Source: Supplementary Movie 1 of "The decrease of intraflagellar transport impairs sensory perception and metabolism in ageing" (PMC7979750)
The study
The authors study intraflagellar transport (IFT), the two-way movement of protein complexes along ciliary microtubules, in sensory neurons of the nematode Caenorhabditis elegans at different adult ages, and its relation to sensory perception and metabolism.

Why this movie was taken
It is live imaging of one IFT component in wild-type (WT) worms. CHE-11 (IFT140), a core component of the IFT-A complex, is tagged with GFP at its endogenous gene; the grey-scale signal is CHE-11::GFP in phasmid cilia. Two panels side by side: left, day 1 of adulthood; right, day 10 of adulthood (past the reproductive period). Worms were anaesthetised with levamisole, mounted on agar pads and filmed by spinning disc confocal microscopy (100x objective, 200 ms exposure, about 30 s). The printed clock runs from 0 to 29 sec over 88 frames, so about 0.33 s per frame. Scale bar 2 µm (the unit is garbled in the supplement's caption). Which end of each cilium is the base is not labelled.

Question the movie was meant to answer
How is CHE-11::GFP distributed and how does it move along phasmid cilia in worms of these two ages?

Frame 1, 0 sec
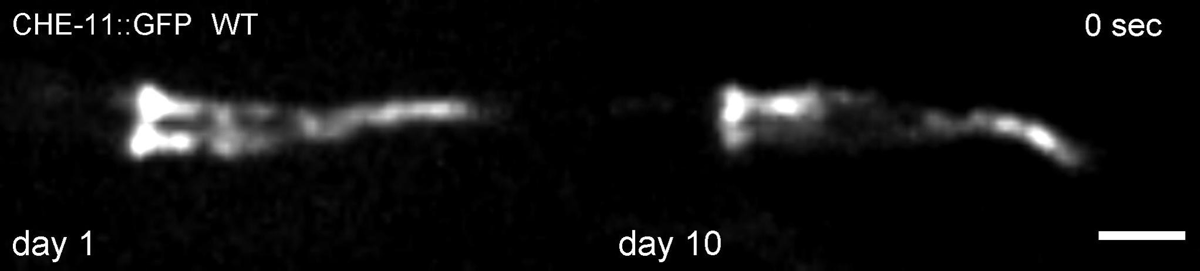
These are the sensory endings of phasmid neurons, probably PHA and PHB, whose paired cilia run through a glial channel in the tail to sample the outside. The cilium makes no protein, so IFT trains must supply it. From other work in C. elegans, kinesin-II and OSM-3 together carry trains from the base along the middle-segment doublet microtubules, OSM-3 alone continues along the distal singlets, and dynein-2 brings them back. CHE-11 (IFT140) belongs to IFT-A, which supports return transport and entry of some membrane proteins, so its GFP reports where IFT-A is pooled or travelling.

In both worms IFT-A is most concentrated in a paired pool at one end, which I take to be the ciliary bases, where trains assemble. On day 1 both bases are strong, and patches along the two separate shafts are probably trains. Farther out the cilia converge into one bright strand, perhaps from overlapping signal as well as enrichment. At day 10 IFT-A still reaches the far end over a similar span of about 8 µm, but one base is dimmer and the middle stretch is faint, which could reflect age, focus or individual variation. The coming frames should test whether CHE-11 movement differs between ages.

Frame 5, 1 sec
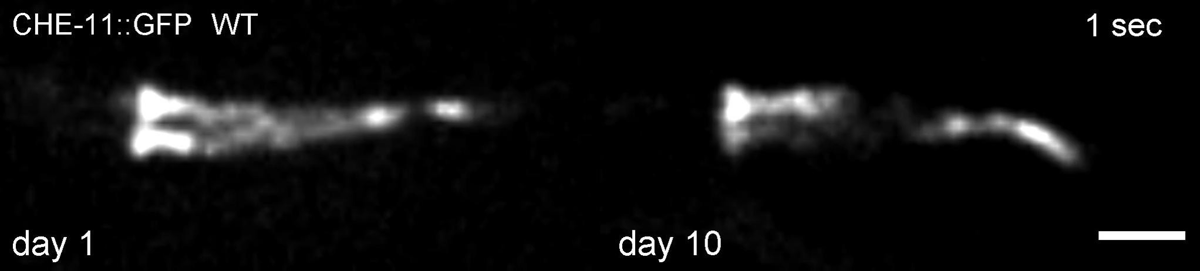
On day 1, motors are carrying IFT-A outward as discrete trains. One compact CHE-11 train in the converged outer stretch moves about 1.1 µm away from the presumed bases in about 1 s. That is close to published speeds for OSM-3-driven anterograde transport on distal singlets, and it supports my base-to-tip orientation. A second train ahead of it also advances, and a dark gap opens between them, so the strand I described at 0 sec was at least partly several trains blurred together. Behind them, a more diffuse patch spreads outward along the paired shafts while the basal pools stay strong, so the bases probably keep resupplying the cilium.

At day 10, CHE-11 patches near the base and in the outer stretch also creep outward, but only about 0.4 µm in 1.3 s, while the bright distal strand hardly changes. Transport therefore persists but looks slower, tentatively, from one worm over one second. I cannot follow a clear retrograde train in either.

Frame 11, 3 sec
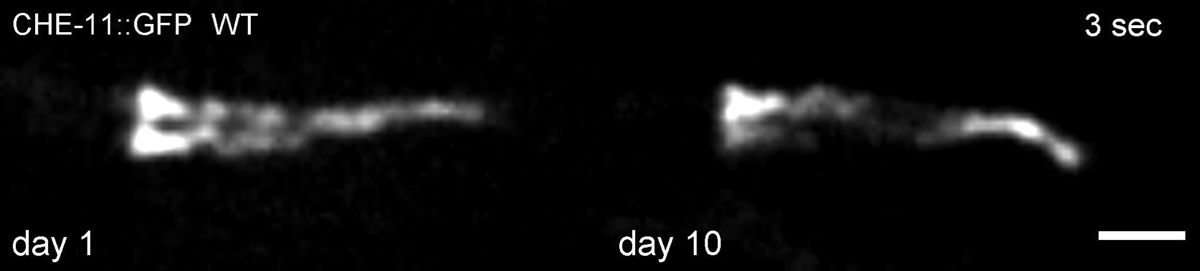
Day 1 motors keep delivering IFT-A outward in succession. The compact CHE-11 train behind the gap advances about 1.8 µm in 1.7 s, roughly 1 µm/s and again consistent with OSM-3 on distal singlets. The train ahead fades as it reaches the far end, and by 3 sec this second one has also spread and dimmed there. Trains are probably arriving at the tips and breaking up for return, as known from other work, although loss of focus could look similar. Another patch has moved into the converged stretch behind them, while the basal pools stay strong.

At day 10 IFT-A still moves outward, but slowly. A patch leaving the brighter base shifts only about 0.4–0.5 µm in 2 s, and an outer patch merges into the distal strand. Within that strand the brightest part slips about 0.3 µm toward the base over the same 2 s, while a dimmer spot separates at the tip end. IFT-A may therefore be moving both ways in the outer cilium: some reaching the tip, some starting back at only about 0.2 µm/s. This strengthens the speed difference between these two worms. I cannot yet follow a return train on day 1.

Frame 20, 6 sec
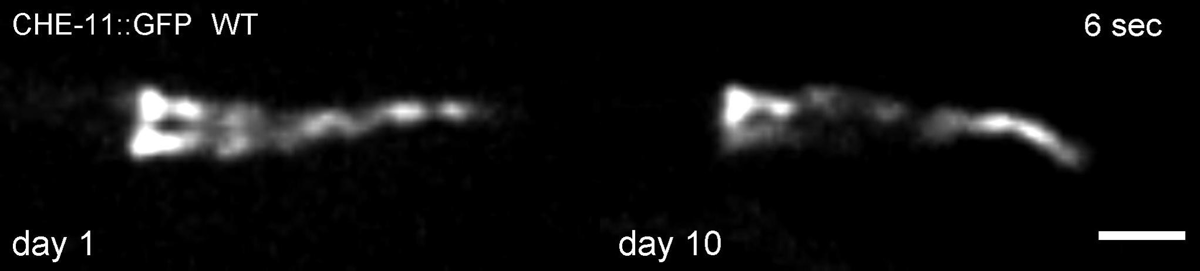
Day 1 cilia now show two-way traffic. A CHE-11 patch on the paired shafts moves away from the bases at roughly 0.8–1 µm/s and joins the converged stretch, probably carried by kinesin-II and OSM-3 together. From about 4.5 to 6 sec another patch runs the other way, about 1.5 µm back from the converged stretch at roughly 1 µm/s, and passes through the outward one. That direction fits dynein-2 returning IFT-A, though retrograde trains are reported faster, about 1.7 µm/s (PMC5331336). New patches leave the bases, and farther out one train advances about 0.9 µm in 1 s with another behind it, so arrivals remain closely spaced.

At day 10, two dimmer IFT-A patches cross the faint middle stretch at about 0.5–0.6 µm/s. My earlier estimate of 0.2–0.3 µm/s was therefore too low for these trains, and the age gap between these worms looks smaller, though still present. The brightest part of the outer strand keeps slipping toward the base, another 0.5 µm or so, and near 6 sec it divides, one part continuing baseward and the other heading for the tip. Opposed movement within one strand favours real return transport over a strand that simply stays in place.

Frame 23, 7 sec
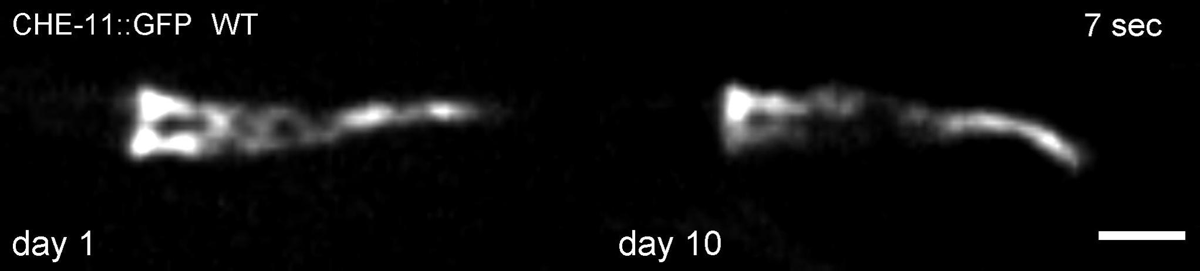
On day 1, OSM-3 probably continues to drive most of the outward traffic in the outer cilium. Two successive CHE-11 trains advance about 0.9–1.0 µm in roughly 1 s and stay separated by a similar distance, while the one ahead of them fades near the tips, again consistent with arrival and disassembly. Nearer the bases, IFT-A extends from the pools along both shafts. A patch on one shaft covers only about 0.5–0.6 µm, so trains may start more slowly where kinesin-II shares the load, as known from other work, although neighbouring patches overlap too much to be sure.

At day 10, a faint middle-stretch patch moves about 0.6 µm and joins the distal strand, supporting the revised speed. The two parts of the divided strand keep separating: one moves about 0.5 µm toward the tip while the other slips about 0.3 µm toward the base. The baseward part continues the drift I have followed since about 1 sec, which new arrivals filling in behind would not easily produce. Slow return of IFT-A, presumably by dynein-2, is now the better reading.

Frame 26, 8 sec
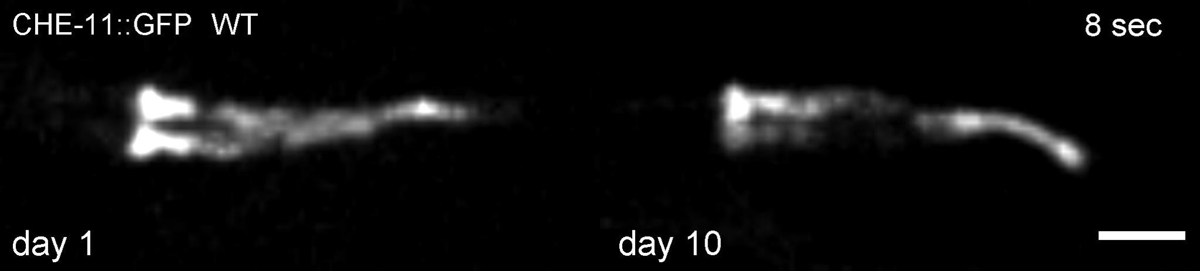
On day 1, trains probably gain speed as they move outward. A CHE-11 patch just beyond one base advances about 0.6 µm in 1 s, a diffuse patch where the cilia converge covers about 1 µm, and a train farther out covers about 1.3 µm. This gradient supports my suggestion of a slower start, and fits kinesin-II carrying trains slowly across the transition zone and handing over to faster OSM-3 in other work (PMC11043347). The leading train dims while faint signal extends a little beyond it, consistent with IFT-A dispersing near the tips, and a new patch emerges along the second shaft.

At day 10, IFT-A builds up at the far end as the strand's distal peak shifts about 0.5 µm outward. Its inner peak drifts another 0.4 µm or so toward the base, far slower than the roughly 1.7 µm/s reported for retrograde trains (PMC5331336). It has now slipped nearly 2 µm since 1 sec, which makes return transport likely rather than a shift caused by faint arrivals. Closer to the base, a small spot also appears to move about 0.9 µm baseward in 1 s, though it is faint. Inner patches advance only slightly.

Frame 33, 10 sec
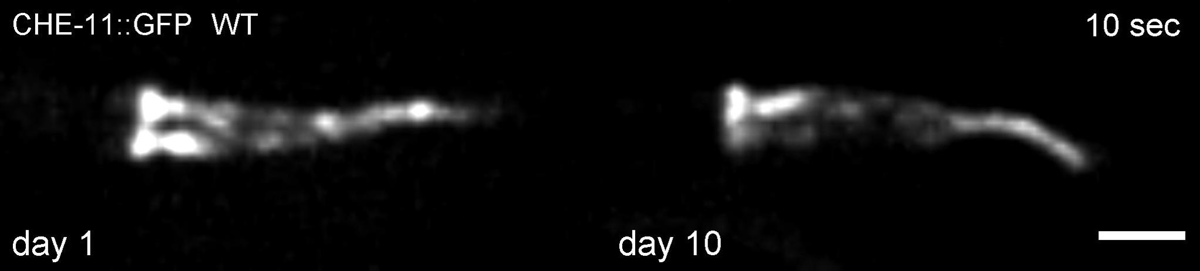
On day 1, IFT-A trains are handed on continuously from the two separate shafts into the shared outer stretch. A CHE-11 patch on one shaft starts at about 0.6 µm/s and nears 1 µm/s as it becomes the compact train where the cilia converge. A patch on the other shaft follows at closer to 1 µm/s. The first patch is one train speeding up along its own path, so the gradient I suggested is not just a comparison between different trains. The leading train fades near the tip, and a new one now occupies almost the same position. One basal pool sends out a large lobe, probably a new train or several leaving together.

At day 10, an elongated CHE-11 patch partly separates from the brighter base but creeps only a few tenths of a micrometre, so departure looks slow. The tip accumulation fades and the strand evens out, consistent with IFT-A dispersing or returning. Its inner peak reaches the strand's inner edge near 9 sec and then loses its identity, perhaps breaking up as it enters the middle stretch. Faint patches moving both ways seem to cross there, but I cannot follow one train from the strand to the base.

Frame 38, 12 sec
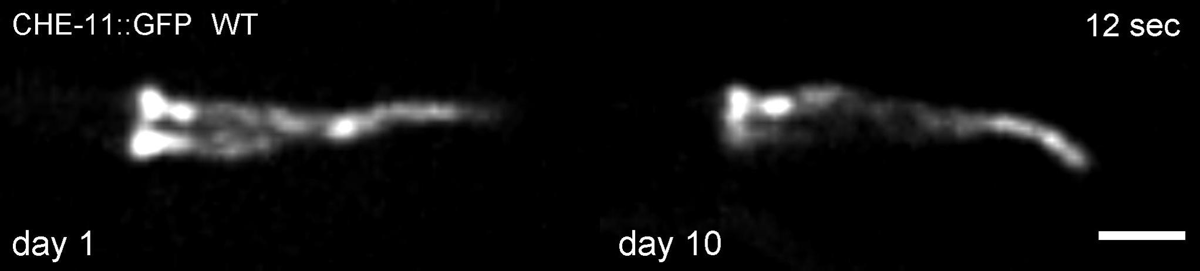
On day 1, IFT-A returns along the outer cilium while new trains keep coming. A bright CHE-11 band retreats from near the tips to where the cilia converge, about 1.7 µm in 1.7 s, roughly 1 µm/s and presumably driven by dynein-2. Outward patches, one per shaft, advance about 1.6–1.8 µm in the same time, and one meets the returning band, so the compact spot there at 12 sec probably holds traffic going both ways. The large lobe beside one base barely advances for about 1 s, then rapidly dims while a weak, elongated patch appears ahead of it. This favours several trains leaving close together over a single large one, although focus could contribute. A compact spot is now separating from the other base.

At day 10, the elongated patch splits: its outer part creeps outward at roughly 0.4 µm/s while a bright spot stays beside the base, suggesting that much IFT-A there is paused or slow to depart. The strand's inner end dims and a bright spot shifts tipward before the strand evens out; neither shows clear return transport.

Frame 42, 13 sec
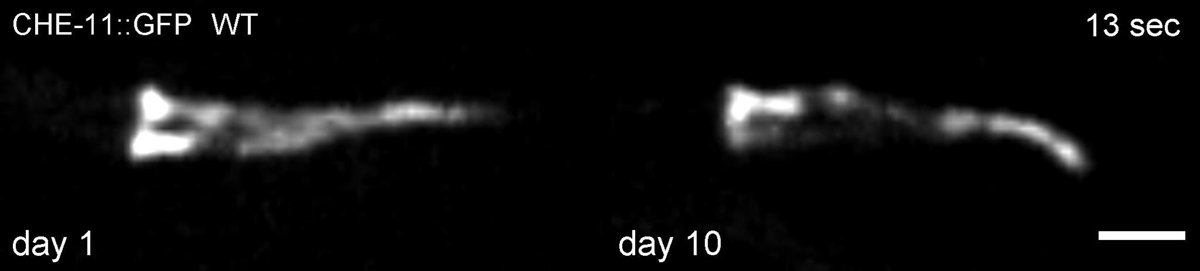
On day 1, both shafts carry IFT-A outward in closely spaced series. Two CHE-11 patches on one shaft advance about 0.9 and 1.2 µm in 1 s, while those on the other move at roughly 1 µm/s before blurring together where the cilia converge. The compact train ahead covers about 1.6 µm in 1.3 s (about 1.2 µm/s), close to published OSM-3 speeds on distal singlets. A fainter patch runs back from the converging stretch at about 1 µm/s, in line with the returning band of 12 sec, so some of that IFT-A is probably still heading for the bases. The spot beside one base stays put briefly, then moves off, while IFT-A again forms a lobe at the other base. This supports burst-like, probably independent, release.

At day 10, the spot beside the base shifts by no more than about 0.2 µm, and the patch ahead of it compacts but creeps at only 0.3 µm/s. A patch at the strand's inner end moves nearer 0.5 µm/s, with faint stretches on either side. The older worm's trains are thus slower near the base, and the gap is wider farther out, where day-1 trains exceed 1 µm/s. I follow no return train in it here.

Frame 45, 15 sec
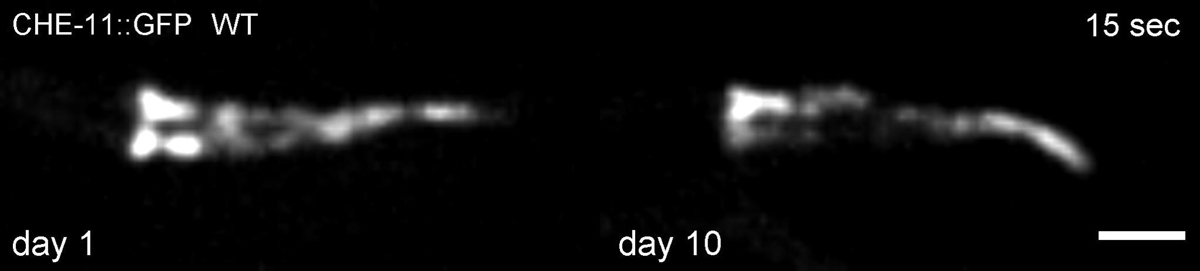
On day 1, train departure near the base looks slower than travel farther out. The lobe at one base pinches into a compact spot, with a dark gap between it and the pool, yet this CHE-11 cluster barely advances. A patch just beyond the other base covers only about 0.4–0.5 µm in 1 s, while a new lobe grows behind it. Where the cilia converge, a patch moves at roughly 1.2 µm/s, and the leading outer train advances about 0.8 µm in 1 s. This again supports a slow start, probably a wait for motors or entry through the transition zone, rather than a steady speed gain to the tip.

At day 10, the base lobe shortens as faint IFT-A bridges toward the patch ahead, which elongates and dims; some material is therefore leaving. That patch and a middle one advance only about 0.2–0.3 µm, so slow movement is not confined to the base, as I suggested at 13 sec. The distal strand evens out and its inner gap fills, without a traceable return train.

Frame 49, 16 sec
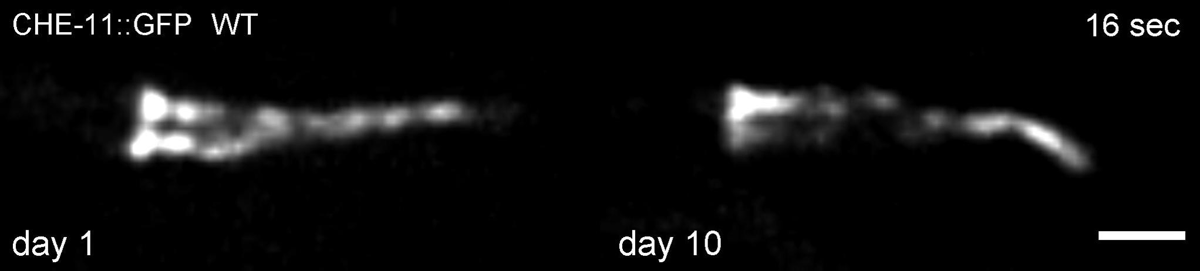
On day 1, the cluster beside one base finally lets IFT-A go, and it leaves slowly, as the slow-start idea predicts. Its CHE-11 front moves out at about 0.5 µm/s while a compact spot stays beside the pool. Departure is therefore partial, probably several trains leaving in turn from a stock that is refilled. The tail seems to reach the converging cilia within 1.3 s, but that is mostly blending with a patch on the other shaft, which passes alongside at a steady 0.8–0.9 µm/s. Trains farther out move at 1.0–1.1 µm/s, and the leader again fades near the tips.

At day 10, the base lobe stays put, but patches beyond it move at about 0.4–0.6 µm/s, those near the base no slower than most of those in mid-cilium. These trains therefore show little of the acceleration seen on day 1, perhaps because handover to OSM-3 adds less speed here, although that is a guess. Along the brighter shaft a faint patch also seems to slip baseward at about 0.7 µm/s through the outward ones, too weak to be certain. The distal strand holds its position.

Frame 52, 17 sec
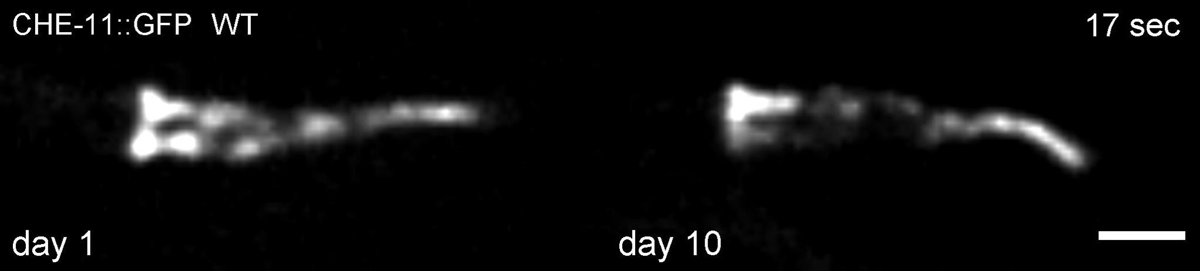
On day 1, the two basal pools again release IFT-A out of step. The CHE-11 cluster beside one base leaves within about 1 s and becomes a patch 0.6–0.7 µm farther along its shaft. Beside the other base the compact spot hardly moves, so it is probably still waiting for motors or entry. The tail this base released earlier now gathers into a discrete train moving at about 0.75 µm/s, with a thin stretch behind it. This suggests that what leaves a base as a smear can resolve into separate trains. Where the cilia converge, a patch advances about 1.1 µm in 1 s, and an outer train covers about 1.3 µm as the leader ahead fades near the tips, supporting faster travel after departure.

At day 10, the base lobe stays put while dim patches in the middle stretch move at only about 0.4–0.5 µm/s. The distal strand keeps its shape, consistent with slow resupply balancing loss, though neither is resolved here.

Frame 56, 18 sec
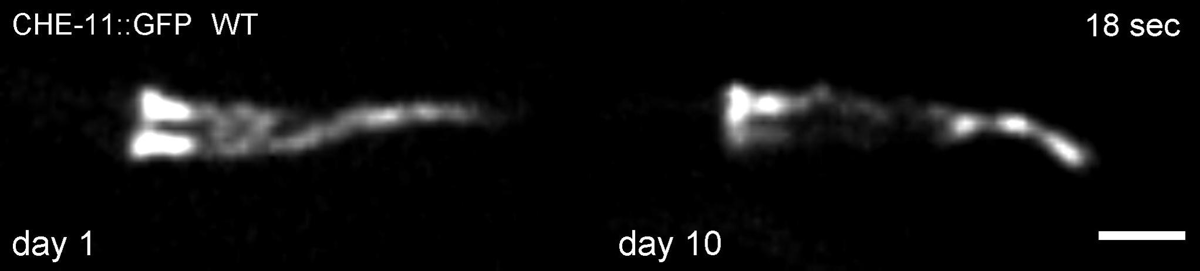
On day 1, IFT-A stocks build up again at both bases while motors clear earlier trains outward. The dark gap behind the waiting spot fills with CHE-11, so both pools now carry bright stubs of similar length. The spot never visibly departs whole, so more IFT-A probably gathers there than leaves. On one shaft, a compact train advances at roughly 0.9 µm/s but stretches into a long band, so that spot was probably several trains moving at unequal speeds: trains can spread apart as well as resolve, adding to my 17 sec view. The train ahead keeps 1.0–1.2 µm/s and merges with the outer strand as the former leader fades near the tips.

At day 10, the distal strand breaks into three clusters: one at its entrance that brightens, one midway and one at the tip. The first two are outward trains that can be followed through the middle stretch since about 10 sec, and they still advance at roughly 0.3–0.5 µm/s, so the clusters reflect slow, spaced arrivals rather than fixed resting places. Only the tip cluster stays nearly in place, where IFT-A probably dwells before returning. The base lobe shortens, but outward loss and return look alike here.

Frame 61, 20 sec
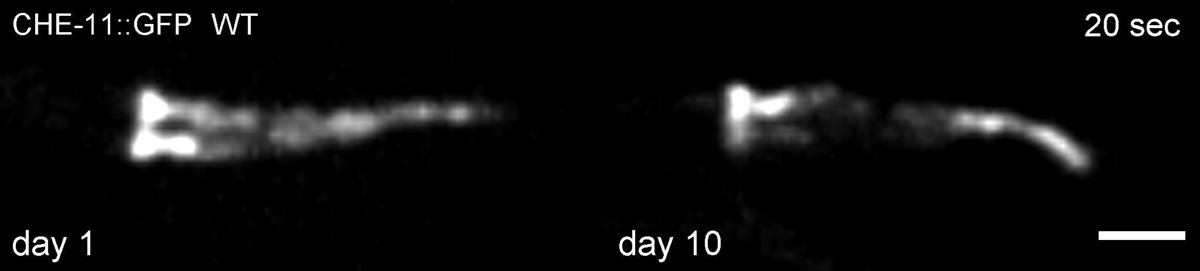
On day 1, the upstream pause of 18 sec now seems to reach the traffic. The IFT-A that was held at both bases is followed, 1.7 s later, by a dim gap across both shafts, about where material leaving at 0.9 µm/s would be, so slow release probably spaces the trains. One base then lets go: its stub thins and CHE-11 spreads along its shaft, while the other keeps its bright spot. A compact train on the first shaft runs at about 1.1 µm/s into the converging stretch. There the long band from the second shaft pulls apart: its front moves on at roughly 0.8 µm/s, while its rear gathers and hesitates for about 0.7 s, perhaps during motor handover, before the signals blend.

At day 10, the midway cluster reverses and slides about 0.5 µm toward the base, roughly 0.3–0.4 µm/s, while the entrance cluster moves outward to meet it and dims. Merging could pull the peak inward, but the drift resembles that of 1–8 sec, so slow return is the likelier cause. The tip cluster keeps its place. The base lobe stays put, and faint mid-cilium patches still head outward.

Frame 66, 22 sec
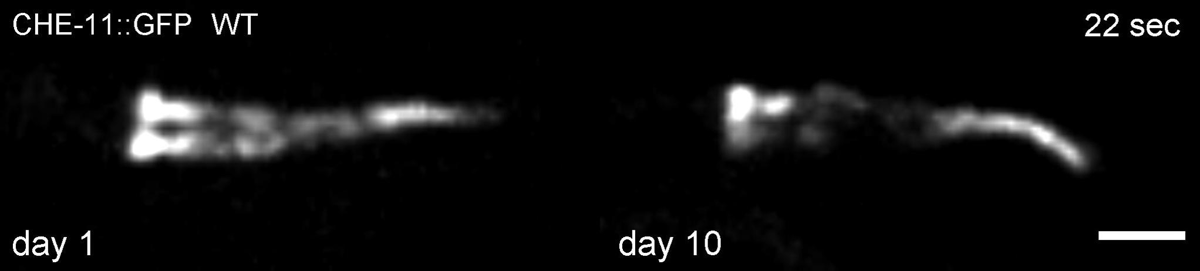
On day 1, the bases take turns again. The one that kept its bright spot at 20 sec now releases much of it: the stub dims and CHE-11 gathers into a new patch that moves off at roughly 0.8 µm/s. The base that had let go meanwhile rebuilds a compact stub, as expected if each cilium loads and releases its own trains. On that shaft two trains travel in line, the leader at about 0.85 µm/s and the follower nearer 0.7. The dark gap between them travels too, which supports release setting the spacing. Farther out, closely spaced trains merge into one bright band while signal fades beyond it, consistent with tip disassembly.

At day 10, IFT-A stays by the base as a shorter, more separate spot. A patch on the other shaft compacts but creeps only 0.2–0.3 µm in 1 s, while entrance material joins the strand at about 0.4 µm/s. The cluster that was sliding baseward moves a further 0.4 µm or so toward the strand's inner edge before the strand evens out. Its persistence after the clusters met favours slow return over simple merging, although it cannot be followed farther in.

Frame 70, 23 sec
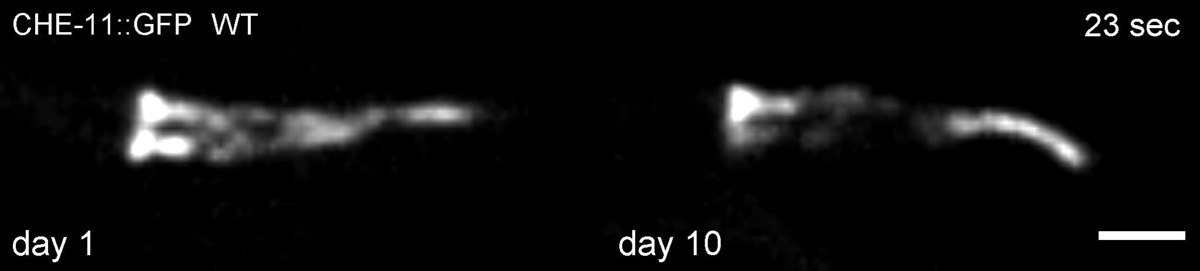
On day 1, IFT-A trains on the two shafts now travel abreast, and motors bring them into the converging stretch as a pair. Two CHE-11 patches, one per shaft, advance about 1.1 µm in 1 s behind a patch moving at 0.9 µm/s. The dark gap between them travels too, then closes as the leading patch abruptly spreads and weakens, leaving only a faint front. Some of that train may have slowed where the shafts meet while the rest ran on, giving another way for spacing to be lost, although shared signal could hide it. The outermost train moves only about 0.6 µm overall, perhaps approaching disassembly. Near the bases, one stub dims as CHE-11 spreads beyond it; the other tightens into a bright spot, consistent with independent release.

At day 10, the base spot rejoins its pool as a stub without clear departure, and the next patch creeps at roughly 0.3 µm/s. The strand briefly shows two clusters, then evens out; return transport remains unresolved.

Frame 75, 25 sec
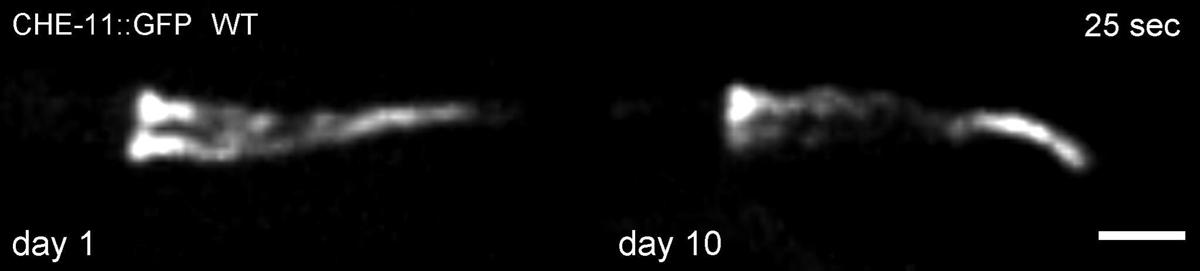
On day 1, the IFT-A that slackened where the shafts meet now moves on. The broad CHE-11 patch gathers within about 0.3 s, then draws out along the outer strand, its brightest part advancing at about 1.3 µm/s and its rear at roughly 0.8 µm/s. Overlapping trains from the two cilia, or uneven handover to OSM-3, could explain that stretching; either way, the 23 sec weakening was not lasting loss. A dark gap opens behind it until the next pair of trains fills in. On one shaft the leader runs at about 1.1 µm/s and its follower nearer 0.7, again supporting faster travel farther out. The bright spot waiting by the other base empties along its shaft within about 1 s, another burst release.

At day 10, the base stub finally disperses into a dim chain of IFT-A, so departure occurs but is slow. The patch ahead creeps at 0.4 µm/s before fading, and faint material nears the strand at a similar speed. The strand's inner end retreats tipward while its tip stays bright; return remains untraceable.

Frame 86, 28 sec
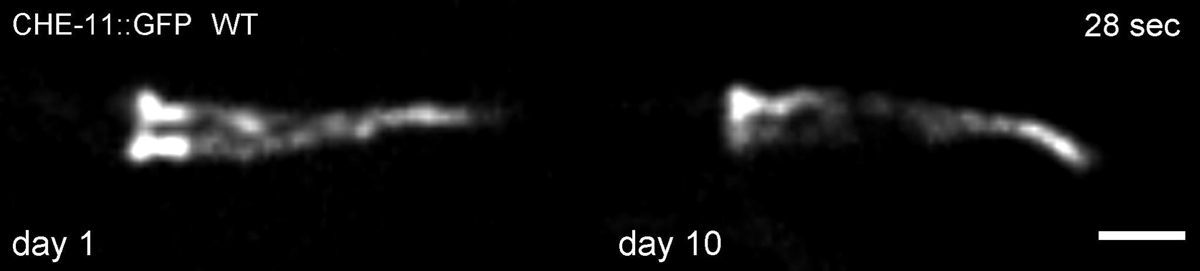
On day 1, the bases no longer take turns. Both release IFT-A near 27 sec, as each stub spreads along its shaft. A patch then gathers on each, and the pair travels nearly abreast. These patches start at about 0.3–0.4 µm/s and speed up to roughly 0.6–0.8, again a slow start. Each cilium may still load independently, so this timing could be chance, but strict alternation no longer fits. Earlier CHE-11 on one shaft ran at about 0.9 µm/s into the converging stretch, while the outermost cluster brightened and then dispersed near the tips.

At day 10, the base rebuilds after its 25 sec dispersal: IFT-A extends from it as a lobe at roughly 0.4 µm/s, while the patch ahead creeps at 0.2–0.4. The strand's inner half dims because its brightest part moves about 1.3 µm toward the tip in 3.7 s, roughly 0.35 µm/s, while slow arrivals fill the faint middle stretch behind it. Outward transport therefore persists all along this older cilium, without the gain in speed seen on day 1. I can follow no clear baseward train in this interval.

